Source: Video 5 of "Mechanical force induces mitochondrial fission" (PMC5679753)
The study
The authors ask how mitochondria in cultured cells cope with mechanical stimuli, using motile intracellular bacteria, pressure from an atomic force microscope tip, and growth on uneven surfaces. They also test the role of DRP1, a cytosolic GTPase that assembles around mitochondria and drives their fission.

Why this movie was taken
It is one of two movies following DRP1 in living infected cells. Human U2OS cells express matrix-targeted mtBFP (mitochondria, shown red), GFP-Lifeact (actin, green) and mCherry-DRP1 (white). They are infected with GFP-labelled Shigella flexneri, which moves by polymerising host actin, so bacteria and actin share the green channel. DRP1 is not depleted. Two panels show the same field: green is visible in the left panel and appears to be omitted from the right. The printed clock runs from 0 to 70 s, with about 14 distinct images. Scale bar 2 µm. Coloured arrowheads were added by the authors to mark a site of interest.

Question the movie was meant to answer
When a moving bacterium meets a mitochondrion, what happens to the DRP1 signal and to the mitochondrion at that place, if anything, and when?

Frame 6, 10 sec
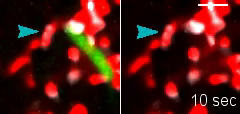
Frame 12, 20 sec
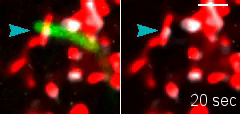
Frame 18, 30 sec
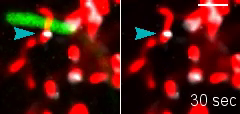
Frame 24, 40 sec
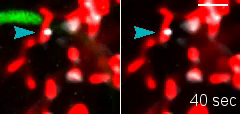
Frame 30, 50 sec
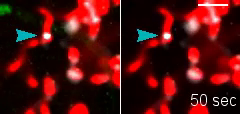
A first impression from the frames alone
The DRP1 focus forms by condensing DRP1 already on the mitochondrion, not by visible net recruitment. Frames: DRP1 is spread and patchy along the segment before contact (0-10 s), gathers at the crossing at 20 s and is one compact focus by 30 s. The notes' intensity readings keep the segment total within about 15% through this change. Knowledge: merging of bound DRP1 oligomers is known, but mechanical stimuli are usually described as recruiting DRP1. Inference: a passing bacterium may trigger lateral coalescence of a pre-loaded pool, so pre-loading could decide which contacted mitochondria divide. Display saturation of the focus and balanced exchange with cytosol are alternatives.

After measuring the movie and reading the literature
A diffuse DRP1 coat tightens into one focus
In one filmed encounter, a mitochondrion already thinly coated with the division protein DRP1 showed that coat tighten into a single bright spot as a moving bacterium crossed it, with almost no change in total displayed DRP1 brightness; where the spot's molecules came from was not tested.

Two limits come first. The claim rests on 1 event in 1 movie, and the test that would identify where the focus molecules came from cannot be run on this file.

What is seen: before a bacterium arrives, the arrowed mitochondrion carries a dim DRP1 coat about 1.7 um long. At 20 s, as the bacterium crosses, the coat has shortened; by 30 s there is one compact focus beside the crossing; at 70 s the mitochondrion is divided there. Summed DRP1 is 12.2k and 13.7k before contact and 12.2-13.9k from 20 to 50 s, a ratio of 1.00-1.01 in three windows. The core doubles while the flanks empty. Clipping probably hides 10-13%, and field dimming adds uncertainty, so a net gain of 0-25% is reasonable and about 45% the worst case.

Controls cut both ways. None of 4 other DRP1 objects in the field tightens (radius ratio 0.94-1.20, against 0.73). But their totals drift by 34-66%, so one flat total could be chance, and one of them, a DRP1-rich knob overlapped by the bacterium, did not respond. In Video 4, both contact sites, neither broadly coated, gain DRP1 locally. Example 2 rises from 3-5k to 10-13k. Example 1 triples in one 5 s step, but part is matched by loss elsewhere and the neck-plus-neighbour total only returns to its starting range. So the contrast with net recruitment is suggestive, not established.

What is inferred: sideways gathering of bound DRP1 is the simplest reading, about 50%. It fits known behaviour: bound units merge into fission oligomers (PMC4755738), and scanning oligomers stall and condense at preconstricted sites (PMC13364638). Balanced release and capture is the main rival: two thirds of the segment signal disappears between 50 and 60 s, before the visible split, so large flux within one 10 s step is possible. The bacterium as cause is also untested.

The source reports that weakly marked regions develop intense puncta on impact and divide, citing this video. In what I read it gives no totals, flank loss or test of redistribution. Fig. 1D shows the Video 4 events; Fig. 1 supplement 1 and Fig. 5 show other experiments. Images may be background-subtracted, denoised and bleach-corrected.

Verdict: the observation is real and partly in the source. The mechanism is plausible but unproven: one new setting for a known behaviour, needing raw data from many coated contacts.

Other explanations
1. Release from the flanks balanced by cytosolic capture at the site (about 30%). For: the rapid 50-60 s loss; bound and cytosolic pools in equilibrium (PMC4755738). Against: flows must match within about 25% in four images. Not excluded.
2. Substantial net recruitment hidden by clipping and display drift (about 12%). For: clipped pixels and a falling field. Against: likely hidden gain is 0-25%, while the core doubles and the flanks empty.
3. Tilt or focus change making a coat project as a spot (about 8%). Against: red mitochondrion extends above and below the spot at 30-50 s. No z data.
4. Coincidence with the bacterium; compatible with any of the above. For: DRP1 totals elsewhere change without visible contact, patchiness begins by 10 s before contact, and the overlapped knob does not respond. Against: the focus forms beside the crossing in the interval of contact, and none of three untouched objects tightens. One event cannot settle cause.

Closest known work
Nearest: PMC4755738 (Ji 2015; passages opened). Same: in U2OS cells, mitochondrially bound Drp1 units merge into larger fission oligomers and some move along the mitochondrion. Differs: discrete puncta, spontaneous or ionomycin-driven, no bacterial contact.
PMC13364638 (Zollo 2026; passages opened). Same: DRP1 oligomers diffuse along mitochondria, stall at preconstricted sites and condense. Differs: no external mechanical trigger in the passages read.
PMC5679753 (source; opened). Same event, described as weak signal becoming intense puncta; no accounting.
PMC7479153 (not opened beyond title and opening): tagging can alter Drp1 puncta, a caution for mCherry-DRP1.
Left as new: the near-constant total and flank loss during one bacterial contact.

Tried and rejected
- Threshold or window choice: flat for cuts 5-30 (a cut of 50 adds an artificial rise) and in three windows.
- Clipping as whole explanation: about 10-13% hidden, at most about 25% by fit.
- Actin bleed: read from the actin-free panel; green and blue agree.
- A general property of the field: 0 of 4 other objects tighten and 4 of 4 change total by at least 34%.
- Video 4 as a clean recruitment control: only partly. Example 1 neck goes 2.5k to 7.7k in one 5 s step (from 0.5-2.8k earlier), while the rest of the field falls 2.7k, of which the adjacent patch is 0.8k; neck plus patch (12.0k) stays within its starting range (10.8-15.2k). Example 2 goes from 3-5k to 10-13k; the field outside also rises, in the key step by 16% as the target rises 91%, and identity of the early focus is uncertain.
- Not tested: source of molecules, cause, effect of pre-loading on fission.

